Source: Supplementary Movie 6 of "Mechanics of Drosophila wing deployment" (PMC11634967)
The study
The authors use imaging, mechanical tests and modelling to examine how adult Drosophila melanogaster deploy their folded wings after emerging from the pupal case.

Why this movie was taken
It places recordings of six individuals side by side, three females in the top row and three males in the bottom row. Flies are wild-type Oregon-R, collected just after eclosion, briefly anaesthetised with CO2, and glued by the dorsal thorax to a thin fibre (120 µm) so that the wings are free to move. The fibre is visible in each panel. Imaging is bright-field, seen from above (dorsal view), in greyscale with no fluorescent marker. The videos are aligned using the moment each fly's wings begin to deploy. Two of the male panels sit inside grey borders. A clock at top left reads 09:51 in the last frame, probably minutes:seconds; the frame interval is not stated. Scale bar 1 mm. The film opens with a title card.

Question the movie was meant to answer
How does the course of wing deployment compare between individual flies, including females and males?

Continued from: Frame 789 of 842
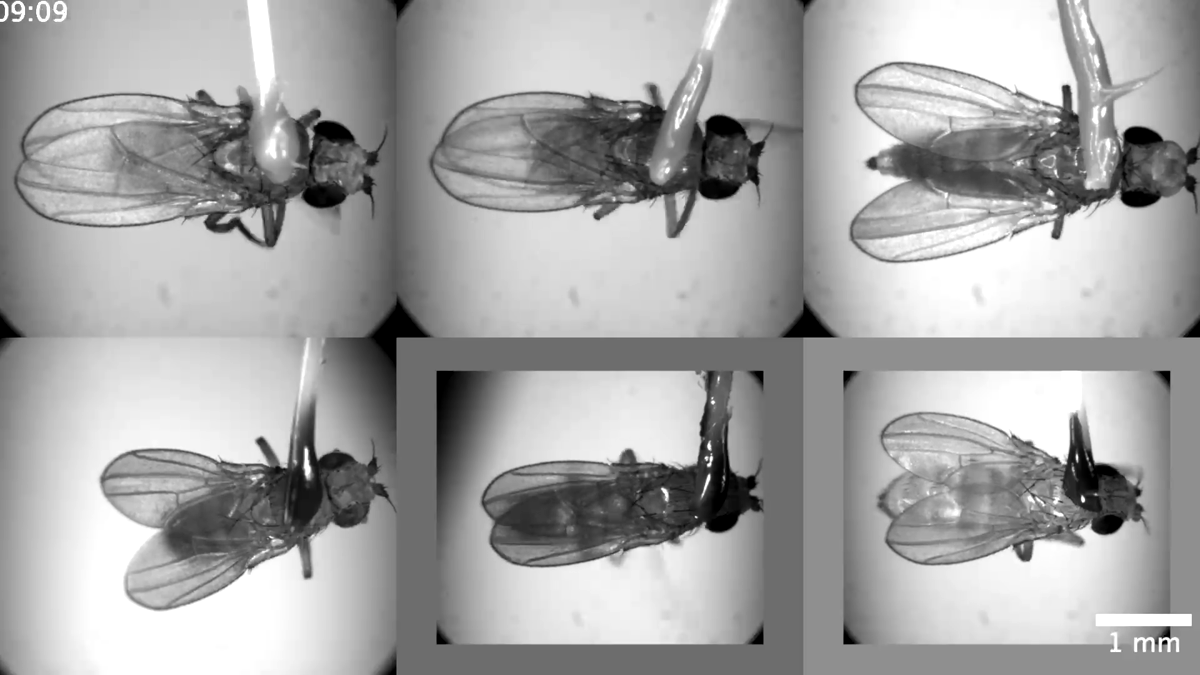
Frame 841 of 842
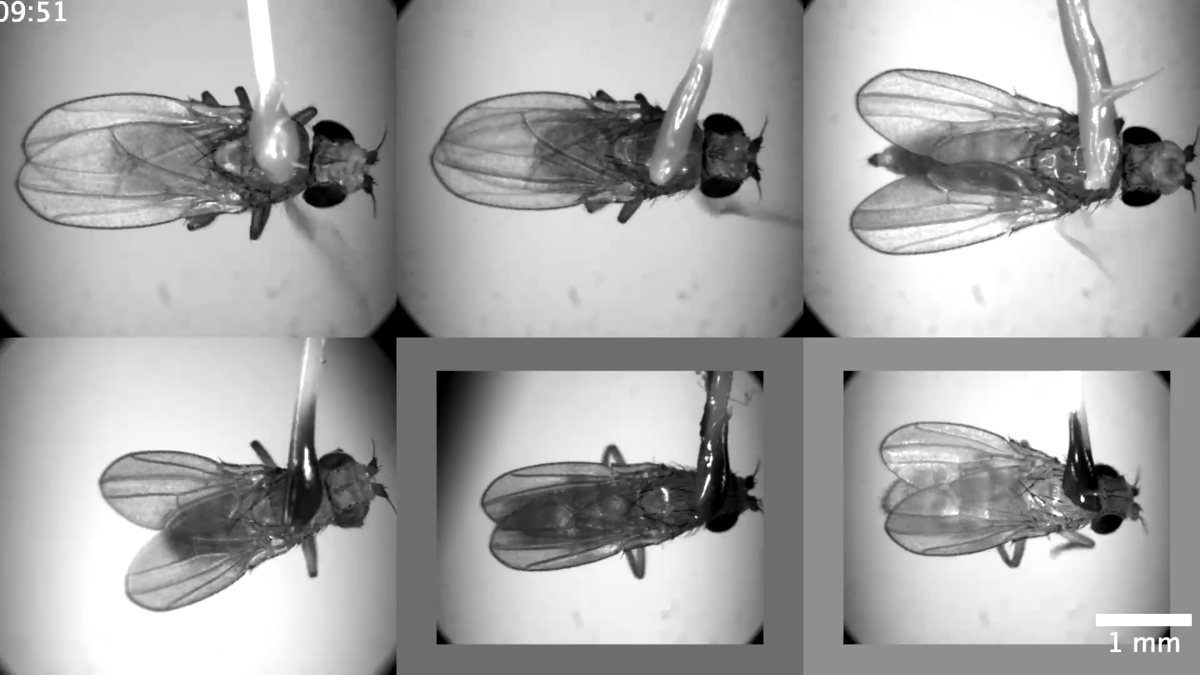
Wing expansion has now plateaued in all six flies: no blade gains clear length over the last 42 seconds, including the first male's, whose tips stay in place. What continues is movement at the hinge and in the body. The third male's wings draw inward between 09:22 and 09:30 as his pointed abdominal tip disappears behind them. The third female's wings close slightly after 09:44 while her abdomen bends, again without visible enlargement. The heads of the first two females and of the first and third males stay flattened, so lower pressure, stiffer sheets or both could explain why growth has stopped.

Taken together, both sexes follow the same course: a folded hold with slow loosening, release of the large folds, then slower stretching to a plateau. Individuals differ more in when each phase comes than in its order. Female blades end at roughly 2.1 to 2.4 mm from hinge to tip and male blades at about 1.7 to 1.8 mm, probably reflecting body size. Tanning, bonding of the cuticles and loss of the epithelium cannot be judged here.

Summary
Newly emerged flies open their wings hydraulically. In other work, swallowed air and abdominal contraction raise haemolymph pressure, which drives fluid into the folded, two-sheet wing; pressure was not measured here. All six flies begin with doubled, creased pads. These stay folded while the abdomen and legs move, but loosen slowly from about 01:40, as the first two females' heads bulge. The large folds then give way, mostly between 02:20 and 03:40. The first two females loosen first, the third female and third male smooth by about 02:47, the middle male opens from about 02:51, and the first male releases at about 03:31. The blades then stretch more slowly, gaining tenths of a millimetre: the first two females mainly until 04:32, the third female mostly until 05:44, and the first male until about 07:40 or slightly later. From about 07:00 abdomens shorten and head bulges shrink in several flies, which probably marks falling pressure. By 09:51 no blade is clearly growing, and the flies mainly move their wings and abdomen. Tanning and bonding of the cuticles cannot be seen.

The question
The movie answers this partly. All six flies follow the same order: a folded hold with slow loosening (frames 191 to 271), fold release (frames 311 to 377), slower stretching (frames 399 to 683) and a plateau (frames 789 to 841). Individuals differ in timing: large folds release up to about a minute apart, and late stretching varies by minutes, with early and late flies in both sexes. Female blades end longer, roughly 2.1 to 2.4 mm against 1.7 to 1.8 mm, probably because females are larger. No sex difference in pace is clear, and three flies per sex cannot exclude one. Alignment at onset hides any difference in waiting time, and leg contact, wing posture and one overexposed interval limit comparison.

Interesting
Hind legs move beside wings at several abrupt releases: the first female's left wing (02:47), the third female's left wing (02:51) and both the first male's wings (03:31 to 03:36). Legs may free a fold that pressure then keeps open, or restrain it; moderately sure they matter locally, unsure which. Test by immobilising or removing hind legs and timing each wing's release.

Some folds hold, then open within seconds, as in the first male, whereas the middle female and middle male spread gradually over 20 to 30 seconds. A fold may resist until a threshold pressure; moderately sure of the pattern, unsure of the cause. Test by measuring haemolymph pressure during high-speed imaging, or inflating excised folded wings.

The head bulge, probably the ptilinum, grows before folds release in the first two females and shrinks once the blades stop enlarging. In the first and third males it is already out at 00:00 and flat by the end. It may serve as a visible pressure gauge; moderately sure, since it was not calibrated. The middle male's abdomen also shortens beneath his closing wings (08:34 to 08:44), which could be relaxation or bending. Test by recording head bulge and pressure together, with side views of the abdomen and wing stiffness tests at successive times, including in bursicon mutants.

